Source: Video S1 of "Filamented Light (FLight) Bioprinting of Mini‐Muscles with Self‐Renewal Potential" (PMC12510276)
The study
The authors use filamented light (FLight) bioprinting to embed mouse primary myoblasts carrying a Pax7-nGFP reporter in a hydrogel of unmodified collagen and fibrinogen (ColFib), containing fine microfilaments and microchannels. Constructs are kept in growth medium for 7 days, then in differentiation medium, and are tested as an in vitro muscle model.

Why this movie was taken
It is part of the basic functional description of the printed tissue. It shows myotubes in a ColFib mini-muscle after 2 weeks of differentiation; the main text cites it with day 14 of culture, so the exact age is unclear. No drug, injury or electrical stimulation is described for it. Single greyscale panel, apparently transmitted light (the mode is not stated for this movie), with no fluorescent marker shown. A text label is printed at top left. There is no clock or scale bar, and frame interval and scale are not stated.

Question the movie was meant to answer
What movement, if any, is there in the unstimulated tissue, and if there is any, where, in which direction and with what timing?

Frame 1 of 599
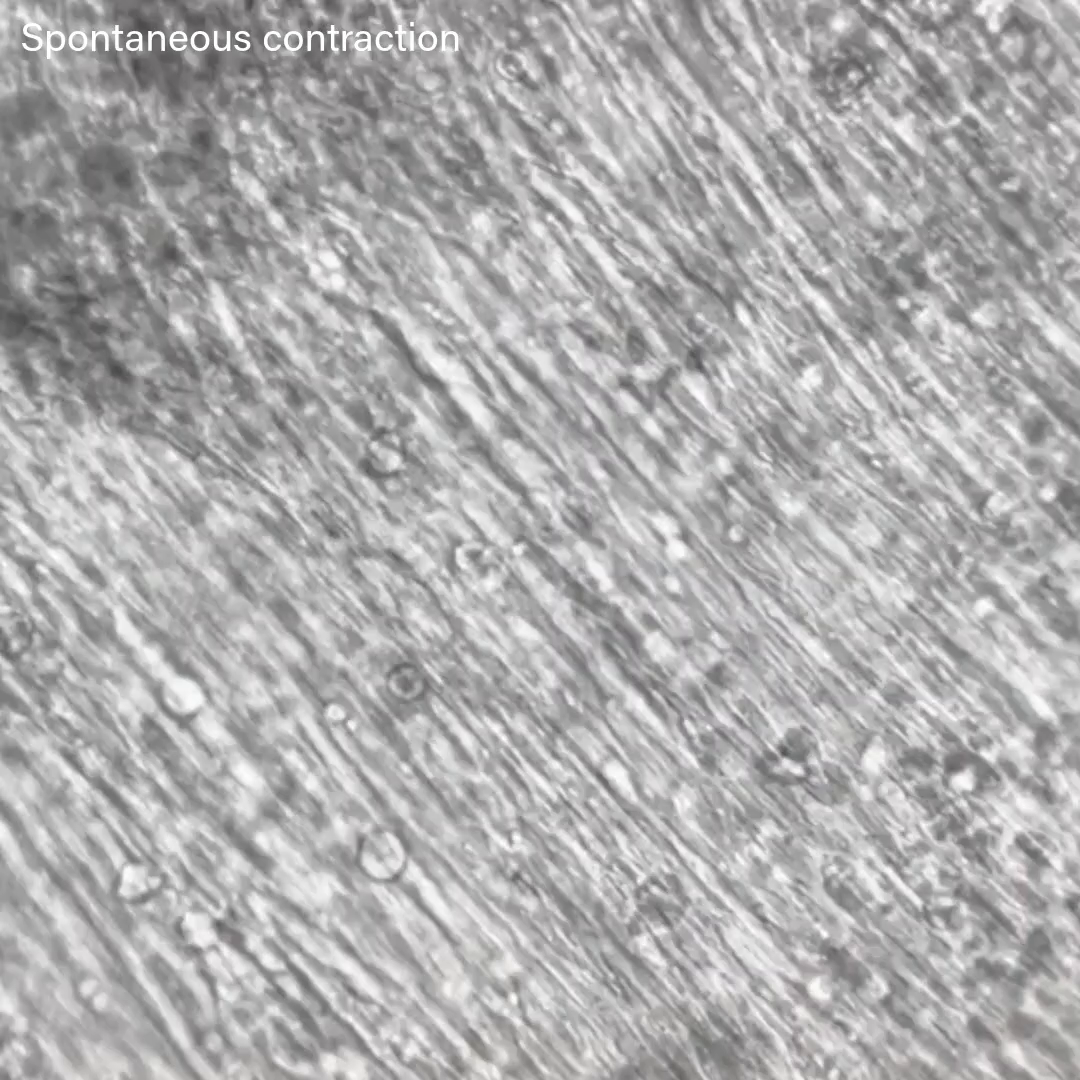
This tissue is a printed mini-muscle: mouse myoblasts seeded in a collagen-fibrin gel have been left to fuse into multinucleated myotubes, using the gel's microfilaments and microchannels as guides. The long, nearly parallel strands running along one shared diagonal fit myotubes aligned with that scaffold, although unlabelled transmitted light cannot cleanly separate cell from gel filament, and several layers overlap. Rounded bodies between the strands are probably unfused, detached or dying cells; Pax7 status cannot be read here. Toward one corner the tissue is darker and its strands less distinct, perhaps because it is thicker or out of focus.

In skeletal myotubes generally, membrane depolarisation opens ryanodine receptors through the voltage sensor Cav1.1, calcium leaves the sarcoplasmic reticulum, and troponin lets myosin pull on actin. Cultured myotubes can fire this sequence without nerve input, as immature membranes depolarise on their own. With no stimulus described, the movie tests whether that happens here, whether shortening follows the strand axis, and whether neighbours move together through electrical coupling or simply by tugging on shared matrix.

The architecture for directed force is in place, but one still frame cannot show whether any myotube is contracting or at rest, despite the printed label; this frame serves as the positional reference.

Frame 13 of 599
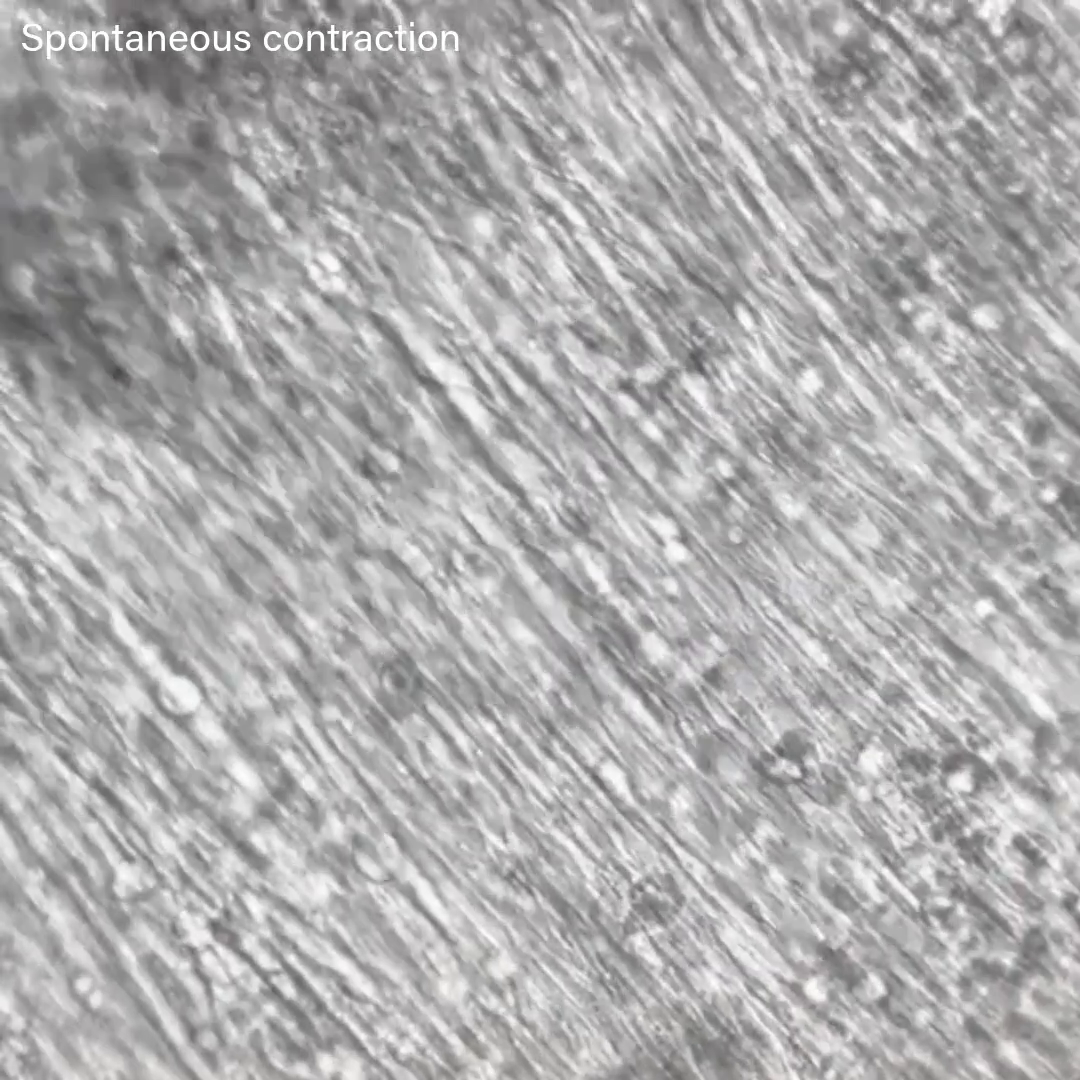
The tissue moves without any described stimulus, and the timing fits a slow recoil ending in a fast twitch. For most of the interval, myotubes and embedded rounded bodies creep a short way together along the strand axis, toward the darker corner. In the last two or three frames they abruptly spring back to about where they began. Several rounded bodies lose their crisp outlines just as this starts; video compression of fast movement would produce that, so it is no evidence for a shift in depth.

Because rounded bodies travel with the strands, the gel is probably carrying them passively, as expected if active myotubes pull on shared matrix. In skeletal muscle generally, calcium release starts shortening quickly, while SERCA-driven calcium reuptake and elastic recoil make relaxation slower, matching this asymmetry. I cannot yet see which myotubes generate force, or exclude stage movement; a repeat, especially one differing between neighbouring regions, would favour contraction.

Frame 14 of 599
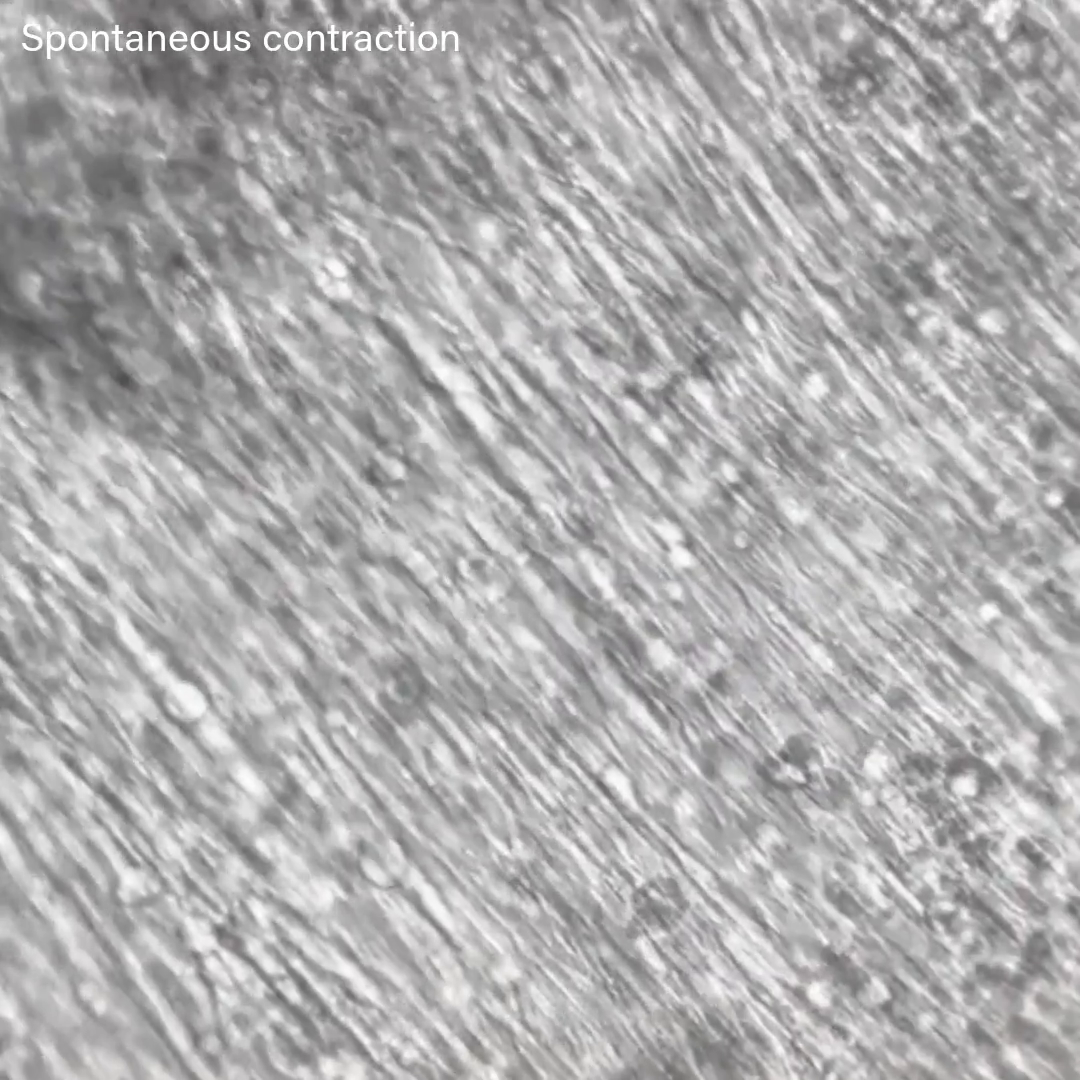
The tissue is in the fast phase of a probable contraction: within one frame step, myotubes and embedded rounded bodies shift together along the strand axis, away from the darker corner. Tissue beside that corner moves nearly a fifth of a large rounded body's diameter, the far end only about three-quarters as far, so the visible strands shorten slightly, by roughly 0.4 percent in this step. The movement fits calcium-activated crossbridges taking up length in some of the myotubes within view.

A rigid stage movement would carry every part equally, so this gradient argues against it. The tissue still slides much more than it shortens, so much of what I see is probably being carried through the shared gel. Release of a pull held from the corner could also shorten the strands, and I see no single myotube that stands out as active.

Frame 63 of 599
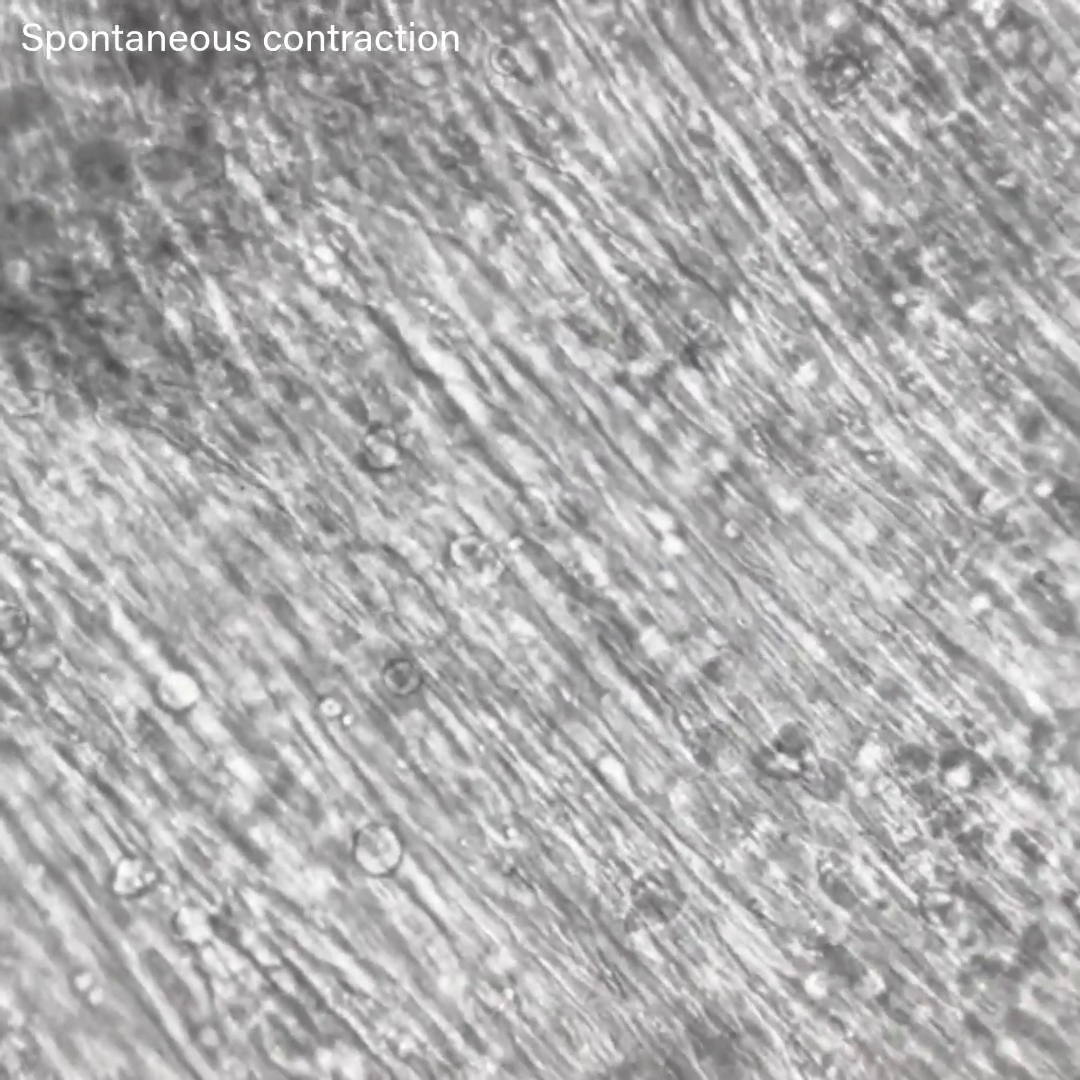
The tissue repeats its movement with no described stimulus, which favours recurrent myotube contraction over a single disturbance. The first twitch carries myotubes and rounded bodies about half a large body's diameter from the settled position, then they creep back to it near the darker corner and rest briefly. A second twitch follows; the tissue returns less than halfway before a third pull takes it about a quarter further than the second. By the current frame it has nearly settled again.

The outward phase takes about seven frames after a rest, the full return thirteen or more, so movement away from the corner is probably the contraction, with calcium reuptake and matrix recoil producing the slower return. The larger third pull fits summation: in skeletal muscle generally, a second firing before relaxation is complete adds to the remaining force.

Neighbouring strands travel almost together, so I can identify no active fibre and cannot tell electrical coupling from mechanical dragging.

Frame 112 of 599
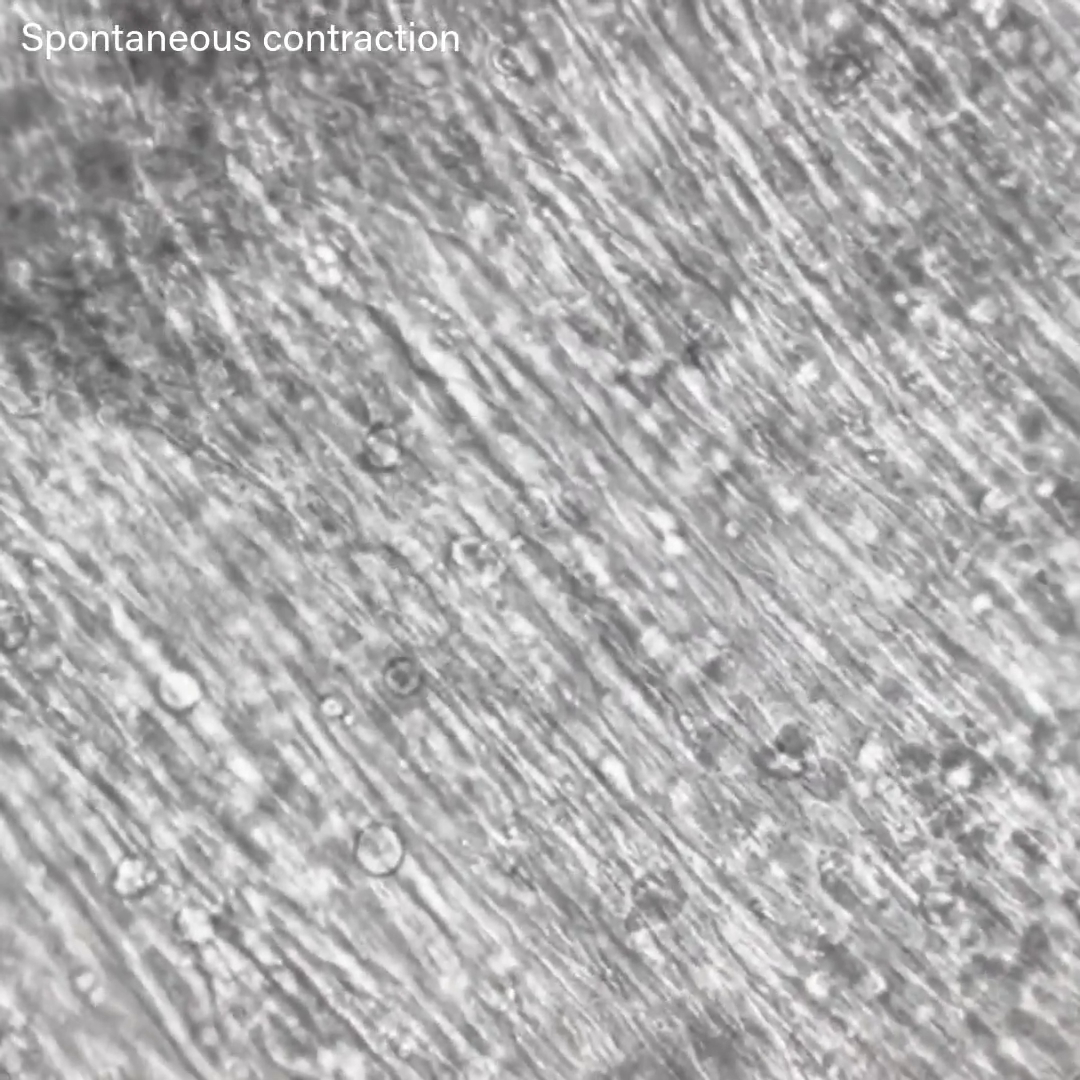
The tissue twitches three more times, strengthening the case for spontaneous contraction. Myotubes and rounded bodies move along the strand axis away from the darker corner, return a little under halfway, and are pulled out again about a quarter further than before. They then return almost to the settled position and make a third, separate excursion. By the current frame the tissue nearly overlies its previous position.

The excursions measure roughly half to two-thirds of a large rounded body's diameter. Again the outward movement is quicker than the return, so the settled position near the corner is probably rest. The paired pulls repeat the earlier pattern: a second firing before relaxation has finished brings the tissue further, as summation would, whereas firing after near-complete recovery gives an excursion of the usual size. Spacing is therefore uneven, with short gaps inside pairs and longer ones between them.

The darker region travels with the rest, so no active fibre or fixed anchor is visible.

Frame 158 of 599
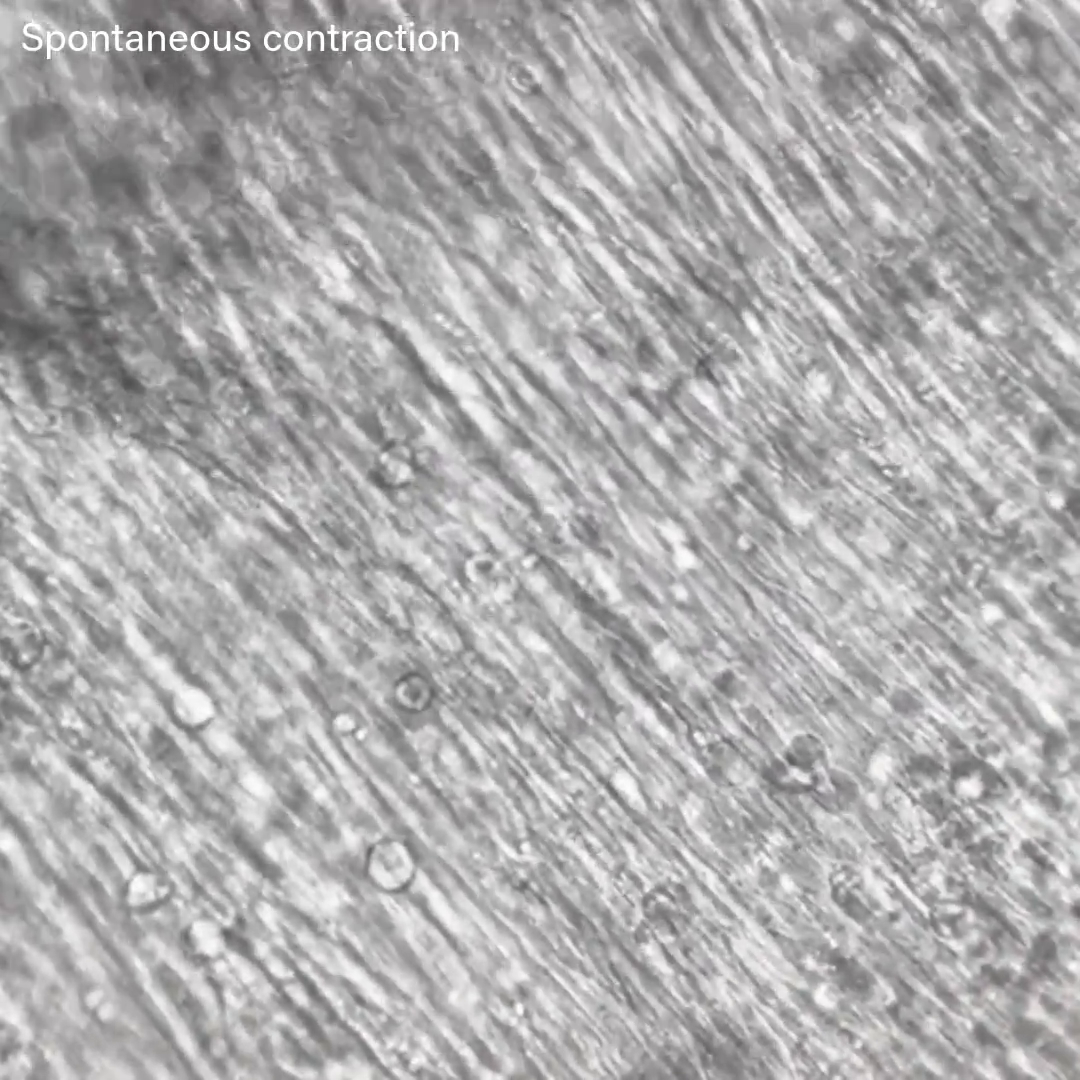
The tissue twitches twice here. Myotubes and rounded bodies first creep the last short distance to rest, then spring away from the darker corner, return almost fully, slowing as they settle, and spring away again, beginning a slight return by the current frame. The fast-away, slower-back pattern supports the outward phase as contraction. The second pull seems to be held near its peak, but successive images there are almost identical, more so than when the tissue rests. The recording has probably repeated frames, so this is no evidence for sustained force.

The far end is displaced only about three-quarters as far as tissue near the darker corner, so the visible tissue is shorter along the strands by a little under one percent. That fits myotubes within view taking up length by crossbridge cycling; a pull from beyond the far end alone would stretch this region instead. Release of a pull from the corner could give the same gradient, but simple stage movement would not. No single active fibre stands out.

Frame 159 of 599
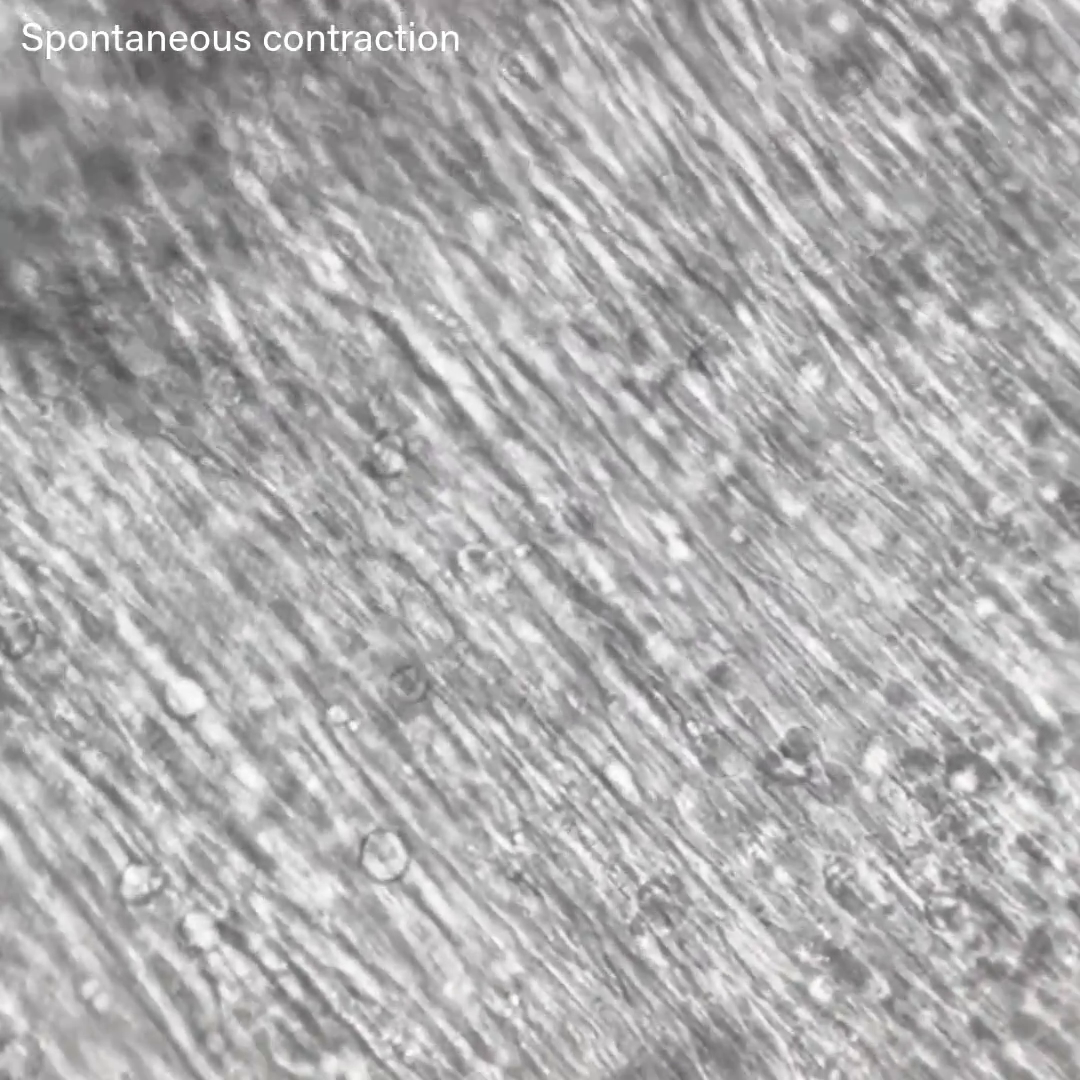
The tissue swings back toward the darker corner, probably as a twitch relaxes. In a single frame step, the myotubes and embedded rounded bodies travel about a quarter of a large rounded body's diameter along the strand axis. That is more than twice the fastest earlier return step and comes straight after nearly repeated images, so the recording is probably catching up; the jump says little about how fast crossbridges let go.

The far end again moves less than tissue nearer the corner, so the visible tissue lengthens slightly along its strands, by about 0.4 percent. That reverses the shortening I noted during movement away. It fits crossbridges letting go as calcium is pumped back into the sarcoplasmic reticulum, while stretched matrix pulls the tissue out again. Myotubes beyond the corner actively stretching this region would look the same, whereas pure stage motion would not produce the gradient.

Neighbouring strands move together, so no single active myotube can be identified.

